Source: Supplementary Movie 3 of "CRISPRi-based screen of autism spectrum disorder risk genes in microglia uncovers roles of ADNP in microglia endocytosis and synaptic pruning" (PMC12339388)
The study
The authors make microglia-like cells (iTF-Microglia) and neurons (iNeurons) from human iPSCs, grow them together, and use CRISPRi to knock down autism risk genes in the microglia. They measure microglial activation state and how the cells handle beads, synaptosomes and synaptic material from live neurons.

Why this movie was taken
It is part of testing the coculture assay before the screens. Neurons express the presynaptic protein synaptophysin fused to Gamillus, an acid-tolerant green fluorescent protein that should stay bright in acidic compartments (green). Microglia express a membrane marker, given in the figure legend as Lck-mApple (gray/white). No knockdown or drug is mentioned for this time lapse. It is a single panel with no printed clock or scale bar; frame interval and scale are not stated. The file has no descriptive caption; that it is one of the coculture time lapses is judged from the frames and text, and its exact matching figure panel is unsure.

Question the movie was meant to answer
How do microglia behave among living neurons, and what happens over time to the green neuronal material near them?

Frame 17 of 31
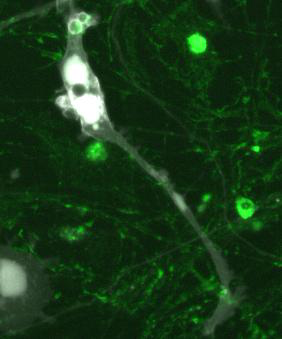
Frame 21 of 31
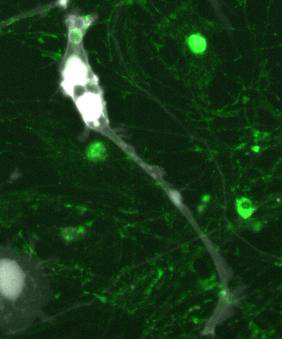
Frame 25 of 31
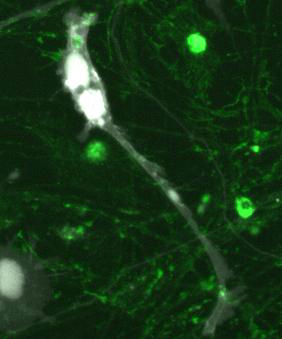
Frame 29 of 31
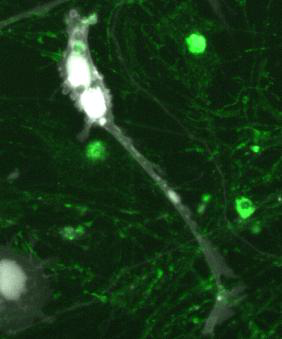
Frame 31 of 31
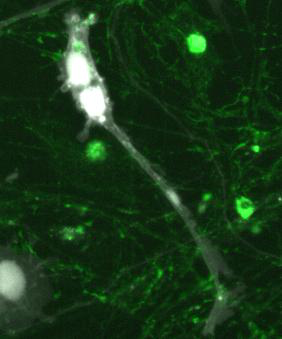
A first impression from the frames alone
A Gamillus-filled membrane compartment leaves the tip and travels to the cell body without losing its signal. Seen: a round, Lck-mApple-rimmed, Gamillus-containing compartment stays at the tip until about frame 17. It moves into the neck by about frame 21 and lies beside the upper lobe by frames 29-31. A ring with little Gamillus follows it to the neck, while another Gamillus patch stays at the tip, so compartments in one cluster have different fates. Known: microglial phagosomes can form on branches and be carried to the soma. Inference: this is an internal phagosome that paused at the tip and was then released for inward transport. Its capture preceded the movie, so the pause and its trigger are the open points.

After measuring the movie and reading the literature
Swallowed synaptic material travels inward within a microglial cell
In one cell, a round membrane compartment carrying green neuronal protein leaves the tip of a microglial process and moves about 9 micrometres to the edge of the cell body while staying green, an event the authors already show and describe in their Figure 2E.

Untested first: nothing here shows that this compartment is sealed, that motors pull it, or that anything held it at the tip. No z-stack, quencher or motor inhibitor exists for this cell, and my check for passive flow was inconclusive.

Microglia often swallow material at the end of a process and bring it back to the cell body. The first reader saw one green, membrane-rimmed compartment make that trip, and the pixels agree for 1 compartment in 1 cell. The ring was followed in 31 of 31 frames, though its fit weakens late. It creeps at first, speeds up around frames 19-22 and stops against the outer edge of the upper bright lobe by frame 29. Neighbouring neurites barely move, while green fades at the old site and rises at the new one. A second ring follows with the same membrane brightness but little green in 12 of 12 frames, so spill-over from the membrane label is not the cause. A green patch stays at the tip.

Two claims need softening. The start is gradual, so a distinct pause and release is not shown. Early green is saturated and the summed signal later falls about 18% as the fitted ring shrinks, so 'without losing its signal' means no large loss. Persistence is expected of an acid-tolerant protein over twelve minutes.

The event is not new. Figure 2E shows this cell and this ring, arrowed from 0 to 12.5 minutes, and its legend says the material is trafficked toward the soma. The Results call it uptake and internal trafficking. Supplementary Figures 2 and 3 hold assay controls, not this time lapse. Matching the figure gives about 25 seconds per frame, a width of 4.6 micrometres, travel of 9 micrometres and 1.7-2.3 micrometres per minute, close to large macrophage phagosomes. The nearest outside paper shows branch-tip phagosomes carried to the cell body in zebrafish microglia; human microglia in fish do likewise, and presynaptic pieces travel inward in mouse slices.

Ordinary phagosome transport is about 75% likely. Passive carriage is the main rival: the neck doubles in width, the tip recedes about 8-12 pixels and both rings go nearly the same distance. Against it, the ring moves 26 pixels while the remaining green patch recedes about 5.

In the one other coculture movie, captured green shifts inward about 14 pixels, partly hidden and short of the cell body: partial support. Movie 1 appears to contain only neurons.

What remains is the speed profile and the mixed fates within one cluster, a minor lead from one cell.

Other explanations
1. Passive carriage as the tip collapses and the neck fills: about 20% as sole cause, more as a contributor. For: neck widens from about 9 to 19 px at y=35, from before the fast phase; tip edge recedes about 8-12 px (f1-31, three thresholds); the two rings travel nearly the same distance over f20-31 (16.5 and 15 px); blebs from about f24. Against: ring moves 26 px while the remaining green patch recedes only about 5 px, and the ring closes on the lobe. Frame-by-frame steps of the two rings correlate only modestly (r = 0.47, 11 steps, noisy fits), which neither supports nor excludes shared flow.
2. Open cup or external object pulled along the surface: about 4%. The figure legend itself says 'phagocytic cup'. Against: complete rim in many frames, travel down the neck.
3. Static neuron above or below: under 1%. The old site darkens and neurites stay put.
4. mApple bleed-through or drift: under 1%.

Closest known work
PMC12339388 (source, opened): the identical event, arrowed and described. Left over: only its kinetics, and the differing fates in one cluster.
PMC9674339 (opened): nearest outside paper; zebrafish microglia form phagosomes at branch tips that are then transported to the cell body. Cargo is apoptotic neurons in vivo.
PMC13250125 (opened): human iPSC-derived microglia in zebrafish form about 5 um phagosomes retracted toward the cell body. Cargo is dying neurons.
PMC5964317 (opened): mouse slices, presynaptic bouton material internalised and trafficked toward the soma, some left at the original site.
PMC5719076 (opened passages): macrophage phagosomes; 3 um ones move at 2.3 um/min, 2 um ones have extended pauses. Bead-like particles, not microglia.
PMC13507173 and PMC4752818 (search results only): dynein-driven phagosome transport.

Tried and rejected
Drift: at most 1.7 px over the movie, 0.1 px beside the neck after f16; rejected. Bleed-through: second ring has matching mApple and low green in 12 of 12 frames; rejected. Static overlay: green leaves the old site and appears at the new one; rejected. Repeated frames: frame differences are even, 3.6-4.7; none found. A sharp pause then release at f17: not supported. Unchanged signal before f20: cannot be tested because of saturation. Filled versus lined: not resolvable. Shared flow of the two rings: step correlation 0.47 over 11 noisy steps, inconclusive. Tip-edge measure fails at f17, f20 and f21, when a bright neighbour enters at the top; those frames were ignored. My earlier statement that Movie 2's green patch merely stays at its tip was wrong: it shifts about 14 px inward.

